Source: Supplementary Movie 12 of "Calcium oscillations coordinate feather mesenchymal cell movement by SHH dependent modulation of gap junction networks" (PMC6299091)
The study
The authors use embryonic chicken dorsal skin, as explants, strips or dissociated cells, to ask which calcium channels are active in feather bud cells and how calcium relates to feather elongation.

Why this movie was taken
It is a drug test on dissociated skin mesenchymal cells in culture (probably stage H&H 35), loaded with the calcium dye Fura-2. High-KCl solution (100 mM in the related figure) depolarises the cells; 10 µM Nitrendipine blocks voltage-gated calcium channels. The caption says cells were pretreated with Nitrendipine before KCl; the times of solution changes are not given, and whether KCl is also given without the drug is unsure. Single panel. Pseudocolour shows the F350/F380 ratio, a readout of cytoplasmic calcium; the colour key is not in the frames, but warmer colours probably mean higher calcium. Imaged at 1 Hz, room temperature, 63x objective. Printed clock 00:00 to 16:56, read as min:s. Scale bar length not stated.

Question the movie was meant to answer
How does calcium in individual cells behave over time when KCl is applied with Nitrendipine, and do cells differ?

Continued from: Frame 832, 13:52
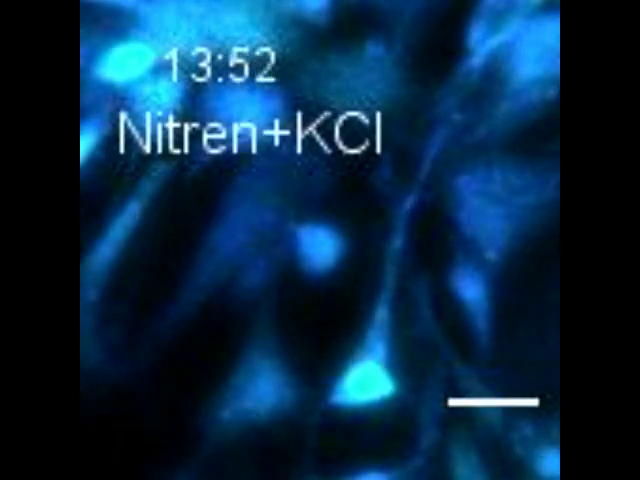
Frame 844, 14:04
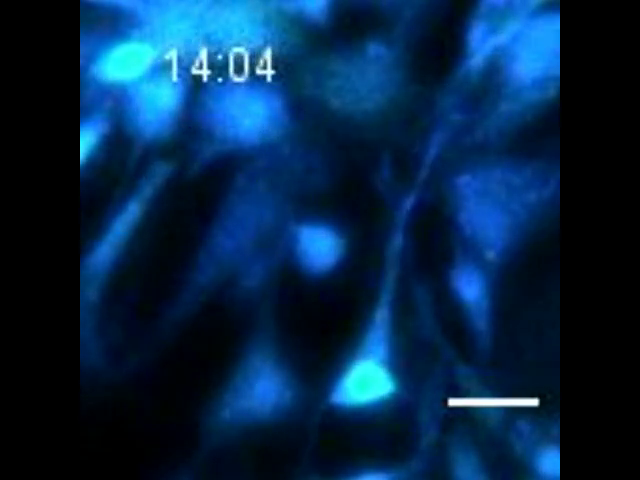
The cells reach the end of the second Nitrendipine plus KCl exposure without a calcium transient, repeating the first block. The label is gone by 14:00, and through 14:04 the rounded cell, the flat triangular cell and the cluster show no jump in Fura-2 ratio, more than 20 s after KCl was first labelled. A merely delayed response is therefore unlikely, since these cells peaked within about 10 s of the unblocked pulses. The broad, dim cell also shows no late surge, so its slower source stays silent when L-type entry is blocked.

Calcium keeps falling in most cells through 13:58, then the fall slows. The flat cell beside the compact one has stopped by about 13:58 to 14:02 and may be turning up at 14:04, while the small oval cell is level. The flat triangular cell, the flat cell beyond the long process and the rim of the long-process cell are still easing down. This order matches the first exposure, in which the same flat cell recovered first. As KCl washes out, repolarisation would restore the driving force for leak, but here the change is barely above the flicker.

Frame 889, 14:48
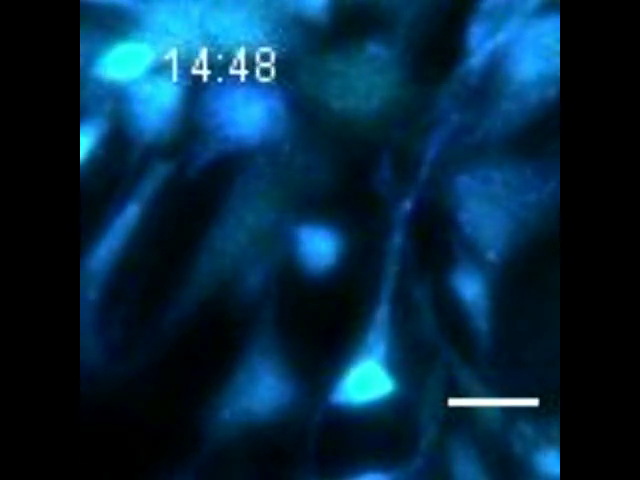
The cells let calcium creep back after the second Nitrendipine plus KCl exposure, reversing the dip they showed during it. The flat cell beside the compact one recovers first, its Fura-2 ratio rising mostly between 14:04 and 14:26 and then more slowly. The broad, dim cell climbs over a similar period, while the flat triangular cell, the small oval cell and the flat cell beyond the long process turn after about 14:10 and rise gradually to 14:48. The compact cell, the thin process and the rim of the long-process cell recover as well, by smaller amounts. This is expected if KCl washout repolarises the membrane and restores the driving force for leak. Returning resting L-type influx could add to it, but cells that never gave a KCl transient recover too, so it is not needed.

None of these rises resembles the abrupt KCl transients. The rounded cell and the spindle cell hardly rise in this interval, so the recovery is not identical everywhere, though background changes could exaggerate it in dim cells. With no stimulus labelled, release from the second block remains untested.

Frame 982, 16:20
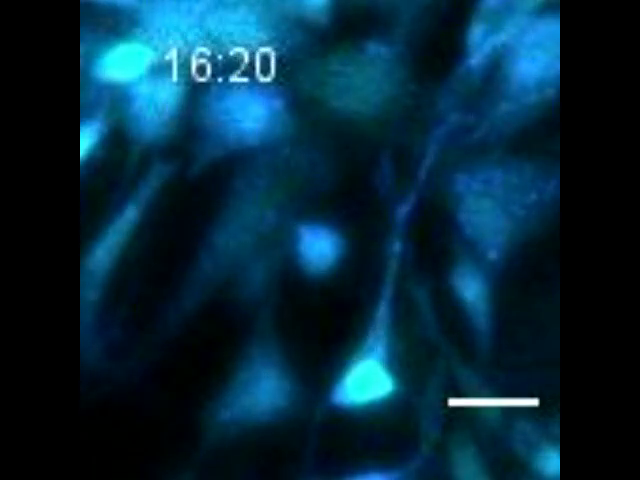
The cells show no KCl-like transient for another minute and a half with no labelled stimulus, but many let their resting ratios rise and one appears to stir on its own. The bright cell at the field's edge beyond the long-process cell body lifts its Fura-2 ratio between about 14:48 and 15:02, then gives back about half of it by 15:40. Its neighbours do not follow, so a small spontaneous event is the likeliest reading, though only part of the cell is in view.

Elsewhere the recovery continues. The rounded cell rises a little by about 15:20 and then holds, and the flat triangular cell, the small oval cell and the rim of the long-process cell creep up throughout, while the compact cell has nearly levelled. Restored resting leak after KCl washout, or returning L-type influx as Nitrendipine leaves, could explain these.

The spindle cell first creeps with the others, then starts to climb faster from about 16:04 and is clearly higher by 16:20. It never gave a clear KCl transient, so L-type recovery is a poor explanation, and because it outpaces its neighbours, bleaching or background drift is unlikely to be the main cause. Without another KCl pulse, recovery from the second block remains untested.

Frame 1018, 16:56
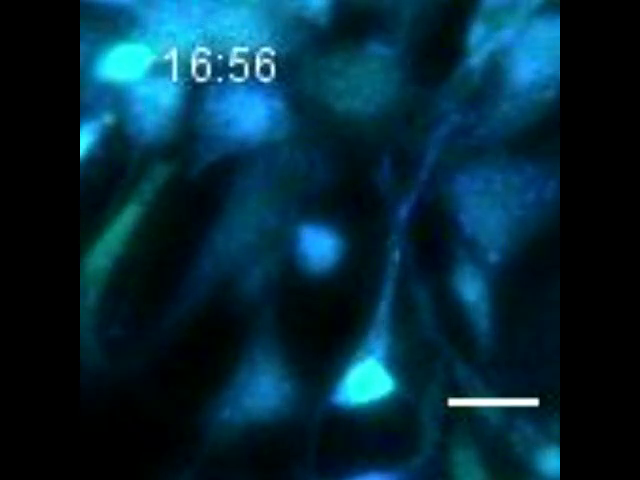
The spindle cell beside the cluster is now raising its own calcium with no stimulus labelled. Its Fura-2 ratio, already climbing at 16:20, steepens around 16:28 to 16:40 along the cell body and its narrow end, then flattens and is still high when the movie ends at 16:56. The rounded, flat triangular and compact cells and the long process barely change, so a bath-wide depolarisation is unlikely, and bleaching or background drift cannot explain it.

The climb takes about 40 s, unlike the two-second KCl jumps, and this cell gave only a slight flicker to KCl. IP3-driven store release with store-operated entry is therefore probably a better explanation than L-type channels, although failing calcium clearance is also possible. Lack of a KCl response thus does not mean a cell is calcium-silent. Whether its calcium falls again, and whether the second Nitrendipine block reverses, remain unseen.

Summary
Dissociated feather-skin mesenchymal cells hold cytoplasmic calcium low with pumps, and a subset admits it quickly when depolarised. KCl at 01:00 raised the Fura-2 ratio within about two seconds in the rounded cell, the flat triangular cell, the cluster, the flat cell beyond the long process and the broad, dim cell, which then climbed a second step by about 01:12. Pumps, and probably channel closure, cleared the fast load within tens of seconds. With Nitrendipine present (label from 03:10), KCl from 04:10 evoked no transient. KCl alone worked again at 09:10, at roughly half size, and at 11:00, mostly at about two thirds, then failed under Nitrendipine plus KCl from 13:40. This fits reversible block of L-type entry. During both blocked exposures most cells lost calcium and recovered over the next minute or two. Between challenges, a slender edge cell (06:50), the triangular cell (07:58) and the spindle cell (from about 16:04) raised calcium with no labelled stimulus. Most resting ratios ended below their 00:00 values; falling calcium, bleaching or background could contribute.

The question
The movie answers this clearly for the main responders. KCl alone evokes brief transients three times (01:00, 09:10, 11:00), while KCl with Nitrendipine evokes none (04:10–04:28, 13:40–13:58) and calcium falls instead. Recovery in the same cells argues strongly against rundown, and four drug-free pulses in a companion recording give nearly equal responses. Cells do differ: some jump at every drug-free pulse, the flat cell beside the compact one fires only in the first, and the long-process, compact, oval and spindle cells give no more than a slight flicker that dim background shares. What sets these differences remains unknown. No KCl pulse follows the second block, ratios are uncalibrated, and the long-process cell body is saturated in the display, so small entry cannot be excluded.

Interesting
The spindle cell gave no clear KCl transient, yet raised its own calcium from about 16:04 to the end. It may use store release and store-operated entry rather than L-type channels. I am confident of the rise, not its source. Thapsigargin, or removing external calcium, would separate these routes, and longer recording would show whether it clears.

Depolarisation lowers calcium where voltage-gated entry is small or blocked. Non-responders dip during KCl alone (09:22, 11:12), and under Nitrendipine responders dip too, suggesting a resting leak that both share. The authors propose CRAC channels, and lanthanum lowers resting ratios in their companion recording. My confidence is moderate: the first fall began about 25 s before KCl, and background shifts affect dim cells. Voltage clamp with background-corrected Fura-2, or a more selective CRAC blocker, would test it.

Recovery after the first block is uneven. Most responders regained half to two thirds of their rise, while the flat cell beside the compact one and the second step of the broad cell did not return. Residual drug, depleted stores or lost channels could explain this; I cannot choose. Longer washout with repeated KCl pulses, and a store-refilling interval, would help.

